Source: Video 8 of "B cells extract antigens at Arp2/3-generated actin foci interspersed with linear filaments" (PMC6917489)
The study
The authors image F-actin where B cells contact an antigen-bearing membrane, and perturb actin regulators, myosin and receptor signalling to ask how the cytoskeleton supports antigen extraction.

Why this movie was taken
It is part of the test of myosin IIa's role in synaptic actin architecture. Primary mouse spleen B cells expressing Lifeact-GFP (labels F-actin; shown in greyscale, brighter means more signal) have spread on plasma membrane sheets loaded with a surrogate antigen, anti-Igκ F(ab')2, which binds the B cell receptor. The antigen is not shown. Left panel: DMSO (solvent control). Right panel: para-nitroblebbistatin (labelled pn-Blebbistatin), an inhibitor of myosin IIa ATPase activity, listed at 50 µM and, in the matching figure, added after spreading. The panels show different cells. TIRF imaging shows only the cell surface close to the substrate. One frame every 100 ms, 400 frames; printed clock 0.0 to 39.9 s. No scale bar is visible.

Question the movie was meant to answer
Does inhibiting myosin IIa activity affect the organisation and dynamics of F-actin at the synapse, and if so how?

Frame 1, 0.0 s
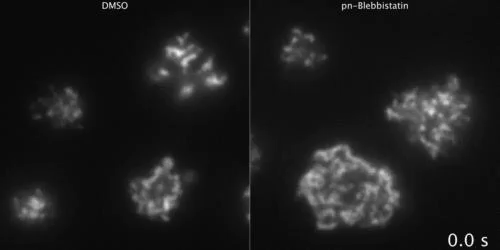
Each B cell here presses its membrane against an antigen-loaded sheet, forming a synapse where B cell receptors bind anti-Igκ and signal for actin assembly. In lymphocytes generally, Arp2/3 builds branched, often protrusive actin, formins build unbranched filaments, and myosin IIa pulls on filaments. B cells use cytoskeletal force to tear antigen from such flexible membranes and internalise it. Blocking the myosin IIa ATPase asks whether contractility also shapes the synaptic actin or keeps it moving.

The cells have already spread, and Lifeact-GFP shows F-actin gathered into dense foci, short ridges and loops with dimmer cortex between them. Control cells range from compact clusters of foci to a cell with separate thick patches and another with foci around a dimmer centre. The inhibited cells carry the same kinds of structure: one has interconnected foci throughout, while the largest has a nearly continuous, scalloped actin border, internal loops and actin-poor gaps. So foci and networks are present despite the inhibitor. That cell's larger footprint could reflect reduced contractility, but cells vary as much within a panel, and if the drug came after spreading, size may predate it. Actin could also look dim where membrane lifts out of the TIRF field. One frame cannot show turnover; the following frames must test that.

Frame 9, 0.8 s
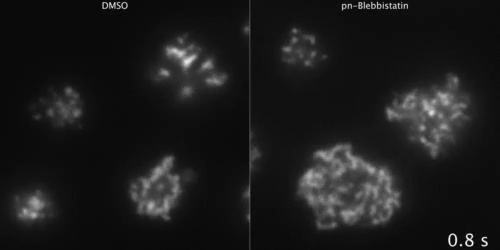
The synaptic actin is remodelling locally in under a second, in both conditions, while each cell's footprint stays nearly fixed. In the control cell with separate patches, the central ridge gains F-actin as the patches on the opposite side fade and shrink. In its ring-like neighbour, the rounded knob at the tip narrows to a tapered ridge.

The inhibited cells remodel too: the small one's linked foci resolve into more separate dots, a focus within the densely networked cell stands out as the actin around it dims, and the largest cell's thick loops and border break into shorter segments. So myosin IIa ATPase activity does not seem to be needed for this fast turnover, assuming the drug is effective.

Patches that gain or lose signal in place, without obvious sliding, fit local polymerisation and disassembly, probably Arp2/3-driven, better than contraction. Small vertical movements of the membrane in the TIRF field could produce part of the change, and 0.8 s is too short to compare rates.

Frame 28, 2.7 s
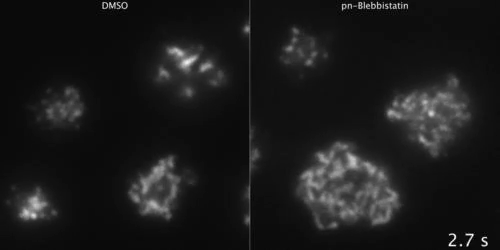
The synaptic actin keeps turning over in both conditions, but its structures have different lifetimes. In the densely networked inhibited cell, one compact F-actin focus holds its place for the whole two seconds while the fainter network around it rearranges, so it is either stable or, more likely, continually rebuilt by local polymerisation. The largest inhibited cell progressively thickens a patch on its border, and nearby strands sharpen into angular loops beside the edge. Such gradual growth in place suggests assembly or filament bundling that does not need myosin IIa ATPase activity.

Control cells behave comparably: the cell with separate patches keeps its central ridge while a peripheral patch fades within about a second, and the most compact cell gains small foci at its flanks. Neither condition shows coordinated inward flow or contraction of the footprint. This supports local turnover as the main process here, although weak contractility or rate differences would need measurement over more cells.

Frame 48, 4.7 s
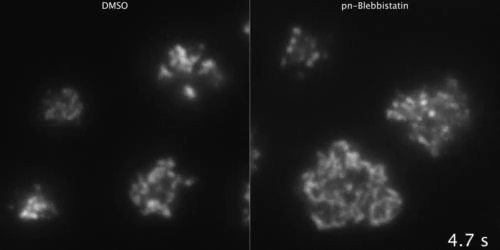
The F-actin structures now change shape as well as intensity, and they do so with myosin IIa inhibited. In the largest inhibited cell, the angular loop at the edge opens over two seconds into a wider, rounder ring, its outer rim bulging slightly beyond the old border, while new strands partly bridge the actin-poor gap at the neighbouring corner. Outward expansion is the reverse of contraction, so polymerisation pushing on the membrane is the likelier driver, although relaxed tension could help.

The densely networked inhibited cell keeps its long-lived focus and strengthens a second one nearby, so foci are also built under the drug.

Control cells remodel on a similar timescale. In the cell with separate patches, the dim patch opposite the ridge regains F-actin within about a second and persists, and the ridge breaks into clustered foci. The ring-like cell builds a small lateral focus where only a faint haze had been, and it becomes faintly linked to the body, probably a short protrusion making contact.

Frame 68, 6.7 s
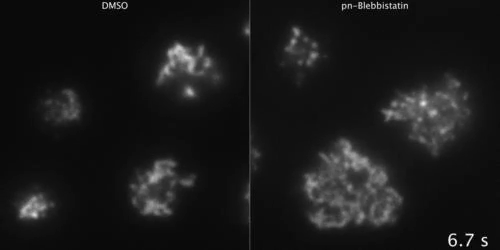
The B cells now build linear F-actin structures alongside their foci, again with or without the inhibitor. In the largest inhibited cell, a thin, straight strand emerges at the border within about a second and then persists, projecting slightly from the edge, while the thick patch beside it spreads into a thinner band. The ring at the opposite edge survives but its rim becomes more uneven. The densely networked inhibited cell extends its pointed end gradually into a small forked tip. These look like filopodium-like bundles, probably elongated by formins or Ena/VASP, so local protrusion continues with myosin IIa blocked. Its two foci remain, but one strengthens as the other dims, so each seems to be regulated locally.

In the control cell with separate patches, strands grow and link the central ridge to its flanking patches, while the isolated focus weakens. The ring-like control thickens its lateral projection, consistent with a contacting protrusion. The dim control cell shifts F-actin toward one side. Neither panel shows coordinated inward flow.

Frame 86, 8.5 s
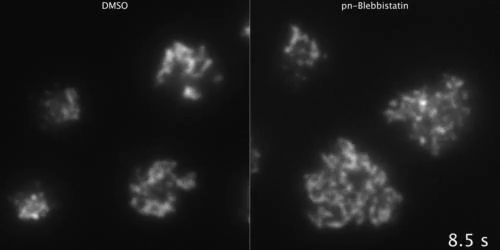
Local assembly and disassembly continue to reshape the synaptic actin, and one structure now retracts with myosin IIa inhibited. The densely networked inhibited cell loses its forked tip within about a second, leaving a blunter, slightly withdrawn end. This probably reflects filament disassembly under membrane tension, though incomplete inhibition or the tip lifting from the substrate could also explain it. The cell's original focus keeps dimming in place while the second one strengthens and another forms near the lower border, so foci rise and fall independently within one synapse.

In the largest inhibited cell, F-actin gradually fills the edge ring, and the straight border strand becomes a thicker, less linear patch, while the central actin-poor gap remains. The small inhibited cell's separate foci become linked into a ring, reversing its earlier breakup.

Among controls, the isolated focus recovers and broadens, and the ring-like cell's lateral projection rounds into a wider patch. Both conditions therefore still interconvert foci and strands without coordinated inward flow, favouring polymerisation-driven turnover over myosin IIa contraction.

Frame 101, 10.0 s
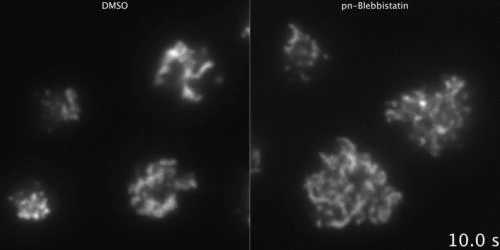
The B cells are now consolidating some foci and short ridges into longer continuous strands, in both conditions. In the control cell with separate patches, the isolated focus stretches toward the main body while a faint bridge fills the gap over about a second, and the neighbouring ridge sharpens into a bent strand. The focus largely holds its place as the link forms, so filament assembly and bundling between the structures explain this better than myosin reeling them together, although a local pull is possible. The ring-like control evens out its curved rim as its lateral projection thins.

With myosin IIa inhibited, the largest cell joins short segments near its lower border into long, curved strands, and its top patch opens into a hooked arch. Formation of strands therefore does not appear to require myosin IIa ATPase activity; formins and crosslinkers probably contribute. The densely networked cell's original focus fades almost completely into its surroundings, leaving the second as its long-lived focus. The small cell keeps the two flanks of its ring, and faint foci and a short strand appear just outside its network, probably tentative new contacts that begin to widen its footprint.

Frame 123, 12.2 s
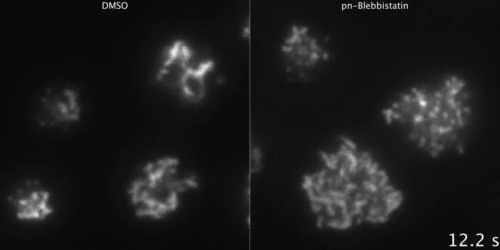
The control cell with separate patches now builds a closed actin ring out of the bridged focus. Over about two seconds the focus extends a curved arm around an actin-poor gap, and its free end meets the neighbouring ridge while the original bright spot shrinks. Gradual extension with loss behind it fits assembly along a curved path coupled to disassembly. The ring could instead outline a spot where membrane lifts or invaginates, perhaps during antigen uptake, but the antigen is not shown. The inhibited cell opened a similar ring earlier, so rings form with or without myosin IIa inhibition. The control cell's opposite strand meanwhile breaks into beads.

With the drug, the densely networked cell rebuilds a small forked tip where the earlier one withdrew and gains a focus at its lower corner, while its long-lived focus persists. The largest cell straightens its hooked arch, and the filled edge ring loses F-actin as a dense patch builds at the neighbouring corner of the same lobe. The small cell strengthens a focus just beyond one flank while its fainter outlying actin dims. Sites of protrusion and contact therefore remain usable, and reusable, under the inhibitor.

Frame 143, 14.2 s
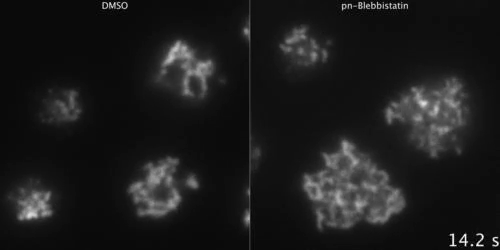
The synaptic actin now opens into meshes, again with myosin IIa inhibited. In the largest inhibited cell, the slanting strand at the apex shortens into a compact focus within about a second and joins the arch below it. Together they frame an actin-poor opening, and similar loops become clearer inside the cell and along its border. Strands that persist while actin between them dims suggest selective disassembly alongside new assembly, probably with crosslinkers holding the strands together. This argues against myosin IIa activity being required to arrange actin into a mesh.

The densely networked inhibited cell keeps its long-lived focus and forked tip, and builds a short ridge beside the focus late in the interval.

In the control cell with separate patches, the ring persists but becomes more angular as the ridge feeding it dims. The ring-like control loses the actin bridge to its lateral projection, leaving an isolated patch that stays in place. Its link probably disassembled or lifted from the substrate, since contraction should have drawn the patch inward.

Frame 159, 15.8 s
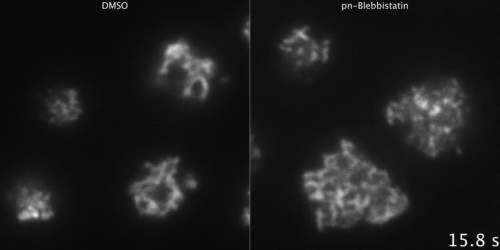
The largest inhibited cell is pushing out a small sheet-like protrusion with myosin IIa blocked. Over about a second, the edge of its lower lobe, beside the corner where the dense patch had formed, fills with diffuse F-actin and becomes a smooth, convex front that advances slightly and then holds. A broad sheet rather than a spike suggests Arp2/3-branched polymerisation, although membrane settling closer to the substrate could contribute. The mesh in the rest of the cell persists, including the opening below the apex, so sheet-like and mesh-like actin coexist in one synapse.

The densely networked inhibited cell keeps its long-lived focus, while the ridge beside it strengthens into a comparable focus. The small inhibited cell lengthens the focus beyond its flank into a short strand lying close to the main network.

In the control cell with separate patches, the apical strands merge into a compact patch as the ring below narrows. Local contraction could produce this, but so could disassembly with new assembly nearby. The ring-like control thins into finer strands around its actin-poor centre, and its isolated patch fades in place, again favouring disassembly or lifting over being pulled inward.

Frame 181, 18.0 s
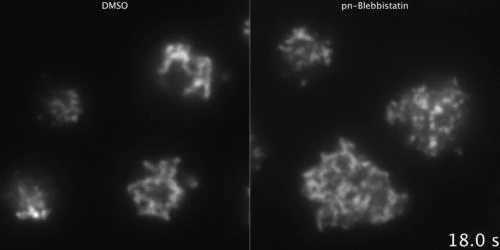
The sheet-like protrusion in the largest inhibited cell proves transient. Over roughly a second its diffuse F-actin thins and the smooth front breaks into an uneven edge with a small knob, leaving a dim gap framed by strands. This fits branched assembly stopping while disassembly continues, with surviving filaments probably bundled, although membrane lifting could add to the dimming. Below the apex, actin gathers into a clearer, rounder ring. The cell therefore switches between sheet and mesh with myosin IIa inhibited.

The densely networked inhibited cell's long-lived focus weakens while the neighbouring one holds and another strengthens near its lower border. The small inhibited cell joins the strand beyond its flank to the main network, so contact area is added under the drug, and it regains an outlying focus where faint ones had come and gone, probably a renewed contact.

In the control cell with separate patches, the ring opens and its outer side straightens into a strand with an inward spur. Tension could straighten it, but selective loss plus assembly is also plausible. Other footprints stay nearly fixed.

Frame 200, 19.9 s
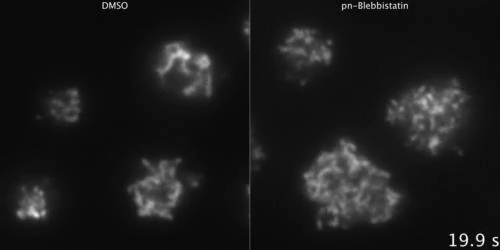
The knob that the largest inhibited cell left after its sheet collapsed now withdraws over about two seconds, blunting that edge by a small amount. Retraction under the drug is more likely to come from filament disassembly and membrane tension than from myosin IIa pulling, though incomplete inhibition or lifting from the substrate remains possible. The ring below the apex loses its round outline as F-actin thickens on one side, and a loop at the opposite lower edge becomes more closed, so mesh openings remain short-lived.

In the densely networked inhibited cell, the neighbouring focus now dims and merges with the already weakened long-lived one into the surrounding network, while the focus near the lower border persists. Neither looks like a fixed structure, which fits sites of sustained assembly whose output varies.

In the control cell with separate patches, the apical patch opens into a loop and a round focus forms within about a second at the top of the straight strand, whose lower part dims. Assembly and loss redistributing F-actin could explain this; local contraction is not excluded. The ring-like control straightens one strand into a narrow outward spike.

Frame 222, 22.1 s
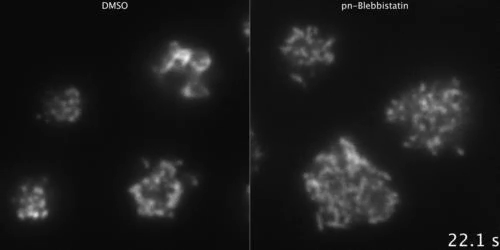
The inhibited B cells keep building and closing F-actin structures. In the largest one, the small hooked loop at the apex fills in over about a second and thickens into one dense, slanting ridge along the border. Filling in place fits polymerisation and crosslinking into a bundle, without myosin IIa activity being needed to draw the strands together. Its previously pointed edge, where the knob withdrew, becomes rounder around a dim area. The small inhibited cell turns its faint outlying focus into a short, brighter strand, so the probable new contact is sustained and growing, while the densely networked cell's lower-border focus weakens.

In the control cell with separate patches, the straight strand loses its middle, leaving the lower patch where it was, and the round focus opens into a ring. A contracting strand should have pulled the patch inward, so disassembly is more likely, although lifting from the substrate could add to the loss. The ring-like control's outward spike breaks down to an isolated dot.

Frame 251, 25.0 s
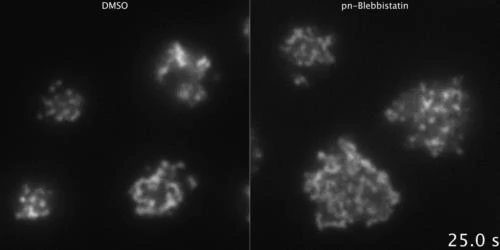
The largest inhibited cell is sealing its border into a continuous actin band with myosin IIa blocked. The strand running down from the apex ends freely at first, with a notch between it and the neighbouring lobe. Within about 1.5 seconds F-actin fills the notch and the strand joins the lobe, the edge moving slightly outward. Outward filling fits polymerisation against the membrane followed by crosslinking, rather than a contractile cable tightening, although membrane settling onto the substrate could contribute. A small knob also forms on the opposite shoulder and persists. The densely networked cell thins its network behind the pointed end, leaving clearer foci in a dimmer background, while the small cell's outlying strand shortens into a compact focus.

In the control cell with separate patches, the upper ring collapses into a short ridge, while the lower patch opens into a ring within about a second, holds it briefly and then fills into a dimmer, clustered patch, so rings are short-lived here too. The dim control gains foci at its upper edge. Neither condition shows coordinated inward flow.

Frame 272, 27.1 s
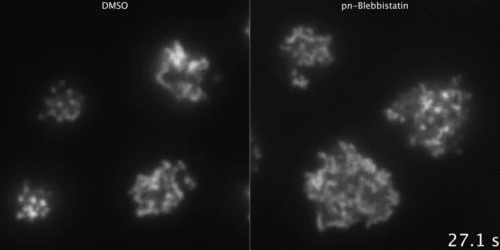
The control cell with separate patches now joins them into a nearly continuous actin border around a dim centre. Over about a second, the lower end of its flanking ridge extends along the cell edge, first as a faint curve and then as a sharper, angled strand reaching the lower patch. The patch stays in place as the link forms, so filament assembly and bundling along the membrane explain this better than contraction, although an edge settling into the TIRF field could also reveal actin already there. The opposite patch lengthens inward toward the apical ridge. A continuous border is therefore not peculiar to the inhibited cells. The ring-like control partly fills its dim centre.

With myosin IIa blocked, the largest cell loses F-actin from its dense apical ridge while patches thicken in place on both flanking borders, so assembly shifts from one stretch of the edge to others; its lower lobe keeps a dim centre. The small cell's outlying focus grows a short arm toward the main body, so the probable contact is still assembling actin.

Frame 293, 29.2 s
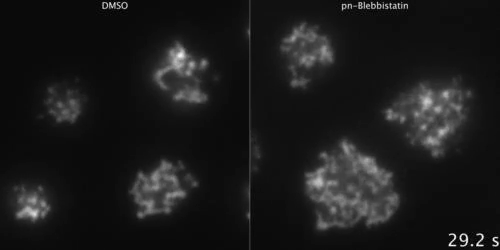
The control B cell with separate patches breaks the actin border it had just built. Within about a second the strand joining its flanking ridge to the lower patch thins and parts. The ridge is left as a thicker hook with a free end, and the lower patch flattens into a band along the edge. The hook does not visibly recoil, so local disassembly, perhaps with membrane lifting, explains the break better than a tensed cable snapping. The side patch resolves into two foci, and a bright focus appears late in the apical patch. The compact control gathers its foci into a ridge along one edge.

With myosin IIa blocked, the small cell's arm and main network grow toward each other until F-actin almost bridges the gap to the outlying contact, which stays in place. The largest cell fills the edge of its lower lobe with fine mesh and rebuilds the border there, while the region beneath its apex dims. Assembly thus continues to move around this synapse and does not appear to need myosin IIa activity.

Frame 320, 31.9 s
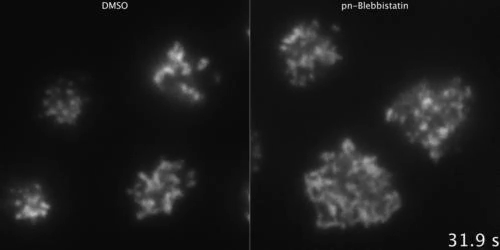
The control cell with separate patches condenses its lower patch from a diffuse band into a narrow, beaded ridge. Over about 1.5 seconds the outer part of the patch fades to haze while a slanting strand sharpens on its inner side and then thins. Actomyosin could compact the patch this way, but its outer end hardly moves, so selective disassembly with bundling of the remaining filaments is at least as likely; membrane lifting could explain the haze. The flanking hook also loses its free tail and thickens near the apical patch.

With myosin IIa blocked, the small cell completes the bridge to its outlying contact, which becomes part of the main network, and a faint new focus appears beyond its opposite edge and strengthens, probably another new contact. The largest cell opens its apical strand into a narrow loop, then closes it into a round focus, and it fills the notch between its lower lobes. Contacts are therefore still added and incorporated under the inhibitor, as expected if polymerisation drives them.

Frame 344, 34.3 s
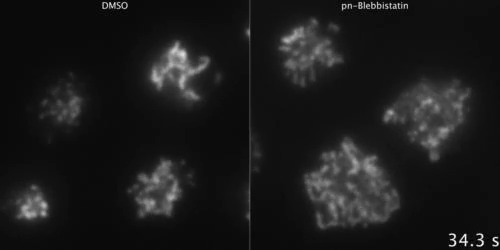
The control cell with separate patches now wires them into a branched actin network. In just over a second, its side focus grows a curved arm inward to the apical cluster, while a second strand extends from the same junction down to the beaded ridge. The outer end of the side focus stays in place, so filaments probably assemble and bundle along the gap rather than pulling the patches together, although actin already there could have come into the TIRF field. The lower ridge then shrinks and its link thins as the arm persists, so branches of one network are lost independently.

With myosin IIa blocked, the largest cell elongates its apical focus into a slanting strand and outlines a loop at its lower corner. The small cell resolves its lower edge into short, parallel strands, and its new outlying focus persists. The densely networked cell dims its interior foci while keeping a strong one at its pointed end. Linear networks thus form in both conditions, without coordinated inward flow.

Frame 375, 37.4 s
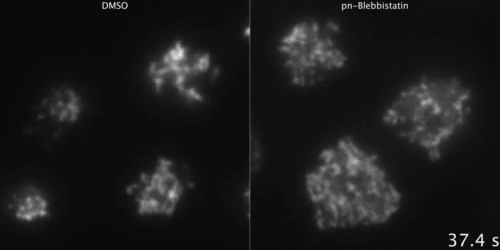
The control cell with separate patches keeps rewiring its branched actin network. Its lower branch first condenses into a short, bright bar while its link to the lower ridge disappears and the ridge turns hazy. Within about 1.5 seconds the bar dims and thins, the ridge sharpens again and the two rejoin. The ridge stays where it was throughout, so local assembly and loss, or membrane moving within the TIRF field, explain this better than sustained pulling. The flanking hook briefly straightens into a thick strand to the apical cluster. This could be transient tension, but the strand then thins and its outer end breaks into beads without being drawn inward. The curved side arm thickens into a patch at its outer end.

With myosin IIa blocked, remodelling continues: the largest cell replaces its corner loop and smooth border segments with finer mesh, the densely networked cell splits its pointed-end focus and rebuilds interior foci, and the small cell's parallel strands fade as its outlying focus strengthens. Strands therefore remain as temporary under the inhibitor as in controls. The small cell's footprint is still growing slightly while most others stay nearly fixed.

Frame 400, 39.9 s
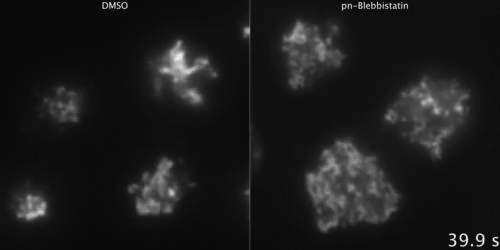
The control cell with separate patches consolidates its branched actin network into a dense apical hub. Within about a second the curved side arm is replaced by a straight strand running to the side patch, while the lower branch disconnects from its ridge and fades. The flanking strand shortens toward the hub and its outer remnant dims to haze. Myosin IIa could tighten such a hub, but the side patch and lower ridge stay in place, so bundling with selective disassembly is at least as likely; membrane lifting could account for the haze.

With myosin IIa blocked, the small cell dims its interior and gathers F-actin into patches at opposite edges, the densely networked cell opens an edge focus into a small ring, and the largest cell thickens its lower corner into a smooth band.

Over 40 s, these cells therefore show broadly similar actin organisation and rapid turnover with or without the inhibitor, arguing against a major requirement for myosin IIa activity. Subtle differences need quantification across many cells, with confirmed inhibition.

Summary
B cells bind anti-Igκ through their B cell receptors and assemble F-actin at the synapse. In both conditions, this actin was continually rebuilt as foci, strands, rings and meshes. Patches changed in under a second (0.0–0.8 s). In the densely networked inhibited cell, one focus faded by 10.0 s while a second, built from 2.7–4.7 s, held its place until it merged into the network at about 18–20 s. In the largest inhibited cell, a ring opened at the edge (2.7–4.7 s), and a sheet-like protrusion formed by 15.8 s and collapsed by 18.0 s. The control cell with separate patches built a ring (12.2 s), a near-continuous border (27.1 s), and then a branched hub (34.3–39.9 s). Most footprints changed little, but the small inhibited cell's more than doubled as it incorporated outlying contacts. Structures mostly grew and faded in place, which fits local polymerisation and disassembly, probably by Arp2/3 and formins, better than sustained contraction.

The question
Partly. Inhibiting myosin IIa produced no obvious loss of F-actin organisation or dynamics. Foci, strands and loops are present in both panels at 0.0 s, and both remodel at 8.5, 18.0, 27.1 and 39.9 s. Turnover rates overlap: after 4 s the actin pattern within a cell correlated with itself at 0.55–0.73 in four controls and 0.64–0.73 in three inhibited cells. None of the five larger or brighter cells measured (two control, three inhibited) showed net inward flow. This argues against a major requirement for myosin IIa activity in maintaining these structures on this antigen. It need not hold elsewhere: on anti-IgM with the integrin ligand ICAM-1, B cells build actin arcs that the same inhibitor disorganises, whereas on anti-IgM alone such arcs are sparse (PMC9142150). The movie cannot exclude modest changes in rate, tension or spreading: it shows few, variable cells, different in each panel, with no before-and-after comparison and no readout of inhibition. It also does not test antigen extraction, which is reduced in B cells lacking myosin IIa (PMC5986709).

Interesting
1. Foci in one synapse are regulated separately: in the densely networked inhibited cell, one died away (4.7–10.0 s) while its neighbour strengthened and lasted about 15 s. Such sites could mark sustained receptor signalling or antigen uptake. I am confident of the persistence, not the function. Test: image antigen, Arp2/3 and clathrin together, with focus tracking.

2. The small inhibited cell grew by incorporating new contacts: a focus beyond its flank joined the network by about 17 s, and an outlying contact, after a failed attempt at 8.5–12 s, was bridged by 31.9 s. Spreading may proceed through such trial contacts, perhaps aided by lowered contractility. Confidence is moderate, as this is one cell. Test: label the membrane, and follow contacts before and after drug and with Arp2/3 or formin inhibitors.

3. Rings around actin-poor gaps opened and closed in both conditions (control, 12.2–18.0 s and around 24 s; inhibited, 4.7 and 18.0 s). They could surround invaginating or lifted membrane, or simply be mesh openings. Confidence in a functional role is low. Test: combine TIRF with a membrane marker, labelled antigen and axial imaging.

